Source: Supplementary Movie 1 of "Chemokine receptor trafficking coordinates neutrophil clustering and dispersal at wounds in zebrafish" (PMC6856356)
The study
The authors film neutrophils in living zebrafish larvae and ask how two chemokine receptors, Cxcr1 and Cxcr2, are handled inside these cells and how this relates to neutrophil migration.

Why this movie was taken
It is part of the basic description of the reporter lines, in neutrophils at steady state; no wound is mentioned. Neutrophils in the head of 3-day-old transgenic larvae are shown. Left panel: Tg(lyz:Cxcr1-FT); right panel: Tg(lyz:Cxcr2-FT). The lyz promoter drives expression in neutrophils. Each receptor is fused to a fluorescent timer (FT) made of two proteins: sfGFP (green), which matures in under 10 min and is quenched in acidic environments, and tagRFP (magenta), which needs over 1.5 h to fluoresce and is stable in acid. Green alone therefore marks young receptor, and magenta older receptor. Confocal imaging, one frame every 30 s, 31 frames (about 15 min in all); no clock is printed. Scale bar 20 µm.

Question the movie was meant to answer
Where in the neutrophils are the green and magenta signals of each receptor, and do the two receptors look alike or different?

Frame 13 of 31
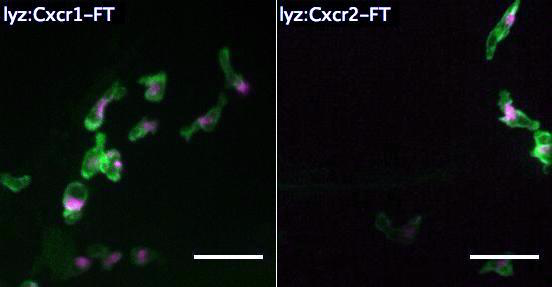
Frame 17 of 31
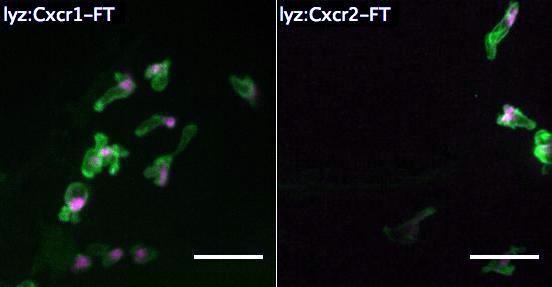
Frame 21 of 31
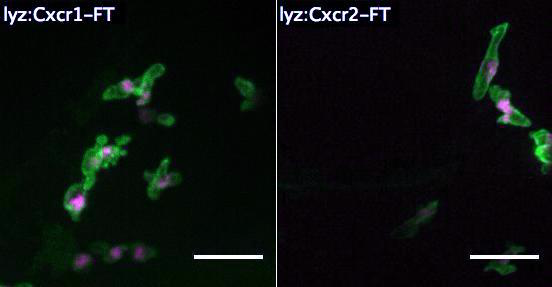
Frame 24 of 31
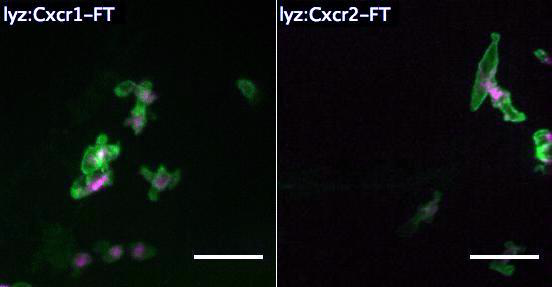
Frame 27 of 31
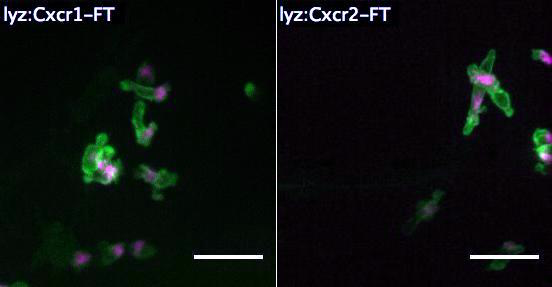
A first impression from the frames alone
A rounded neutrophil that blebs for minutes at its tagRFP pole repolarises the opposite way just after a neighbour's process reaches it. Seen: from frame 1 to about 20 this cell stays in place with its tagRFP mass at one pole. sfGFP-lined, tagRFP-poor blebs repeatedly come and go at that pole without moving the cell. In frames 19-21 an sfGFP process bridges the gap to the opposite pole. In frames 22-24 the cell stretches toward the neighbour, its tagRFP mass becomes a streak heading that way, and its old bleb pole becomes an sfGFP-bright cap. Inference: contact, or a short-range cue from the neighbour, may have ended unproductive blebbing and set a new front. The position of the older-receptor organelles did not predict the final front. Chance timing, or the process belonging to the rounded cell itself, are alternatives.

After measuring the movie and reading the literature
Parked neutrophil reverses after a neighbour reaches it
In one unwounded fish head, one parked white blood cell that had been bulging at one end for ten minutes crawled off from its other end about a minute after a neighbour's arm reached it, but only one of four such starts in the movie followed a touch, so coincidence is not excluded.

What cannot be tested comes first: one movie with one such event, no depth and no controls cannot show that contact caused the reversal.

The event itself is real. In the Cxcr1-FT panel one rounded neutrophil shows a dark, probably nuclear, ring at one end and a compact mass of older receptor at the other. Through frame 21 it does not travel, while green-lined, red-poor bulges come and go beside the red mass. Between frames 18 and 19 a green process crosses the gap to the opposite end. At frame 22 the bulges are gone and the red mass is stretched; the mass then moves about 12 µm in 2 minutes toward and alongside the neighbour, with a bright green cap trailing where the bulges had been.

The process is most likely the neighbour's: it is continuous with the neighbour's rim while the rounded outline is closed, its red/green ratio is low (0.14-0.19), and a green streak stays put as the rounded cell slides past. The ratios of the two rims overlap, so this is not proof.

Is contact the cause? Of four parked-to-moving starts that I could follow by eye, one (this cell) follows a join. Cell A starts unjoined to the cells tested; cell B elongates unjoined but joins the neighbour pair at frame 13, just as it speeds up; and the Cxcr2 cell protrudes about a minute before its join. The rounded cell and its neighbour were also nearly joined at frames 1-2, somewhat more weakly, without reversal for nine minutes. So in this movie a join is not needed for a start, and one earlier near-join was not enough. Against the chance reading stand the timing, the touched side, cell B's speed-up and the Cxcr2 cell's approach to its neighbour; a short-range diffusible cue would fit these. A Movie 2 counterexample that I first counted was withdrawn because the joining test did not show contact.

The red organelles did not foretell the final front in this cell: they sat at the abandoned pole and moved with the new front. If the bulging pole was itself a stalled front, this is expected (inference).

The paper uses the movie only for receptor location; Fig. 1a seems to show the same cell as a still, and Fig. 2 and the supplement parts seen add nothing. The nearest known result, rapid reversal of weakly polarised neutrophil-like cells by a local rear cue, leaves as new only the neighbour-associated timing in one cell in unwounded tissue. I rate it an ordinary repolarisation with suggestive timing.

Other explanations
1) Contact or short-range cue from the neighbour sets the new front (about 30%). For: timing, side, likely ownership of the process; cell B's speed-up at its join; in the Cxcr2 panel the parked cell moves toward an incoming neighbour. Against: n = 1; near-join at frames 1-2 without reversal; cell A starts unjoined; the Cxcr2 cell protrudes at frames 19-20 (joining threshold 6-7), before joining at frame 21 (74), which fits a diffusible cue or chance but not touch.
2) Mechanical towing (about 5%). For: movement toward the process. Against: red mass passes beside the process, which stays in place.
3) The bridge is the rounded cell's own protrusion, or lies at another depth (about 5%). For: rim ratios overlap; no depth. Against: continuity with neighbour, closed outline, low ratio.
Display, drift, bleaching and splicing are excluded as the cause of the shape change.

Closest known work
Nearest, PMC8595366 (opened, passages): optogenetic receptor input at the rear reverses weakly polarised, slow HL-60 neutrophil-like cells; direction flips 27 s after stimulation. Same: quick reversal of a slow cell after a local cue. Differs: in vitro, light, no neighbour.
PMC7372224 (opened, passages): zebrafish neutrophils at wounds propagate calcium alarms by contact via connexin-43, with deceleration on contact with necrotic tissue or clustering cells. Differs: wound, deceleration rather than start.
PMC6805013 (opened, passages): confined neutrophil-like cells lacking WAVE polarise with bleb-based protrusions. Differs: in vitro, mutant.
PMC9038224 (opened, passages): review; search then run phases of zebrafish neutrophil reorientation.
PMC7725310 (abstract only): start of a first pseudopod is a random event in amoeboid cells including neutrophils.
PMC10553818 (abstract only): local Rac inhibition lets neutrophil-like cells redirect.
Left as new: only the in vivo, unwounded, neighbour-associated timing in one cell. Ten searches found no paper on a touch starting a stalled neutrophil at steady state; that is a limited search.

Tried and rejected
Withdrawn: that a Movie 2 cell 'stays although a neighbour abuts it'. They look adjacent by eye, but the joining threshold is only 18-38, so contact is not shown, and that cell drifts away late in the 70 frames. The lower Movie 2 cell of the same look goes from view between frames 13 and 14 with no join to the upper cell (6-11 in frames 5-12, near the background of 6); loss in depth and contact with other cells were not tested, so it is only suggestive.
Joining-threshold test works on visible joins (frame 19; Cxcr2 frame 21). Automatic tracking swaps touching cells, so no formal start rate was computed; the 4 starts were picked by eye. Fixed-window bulge area is contaminated once the cell moves. Movie 3 is green only and crowded; Movie 9 is crowded.

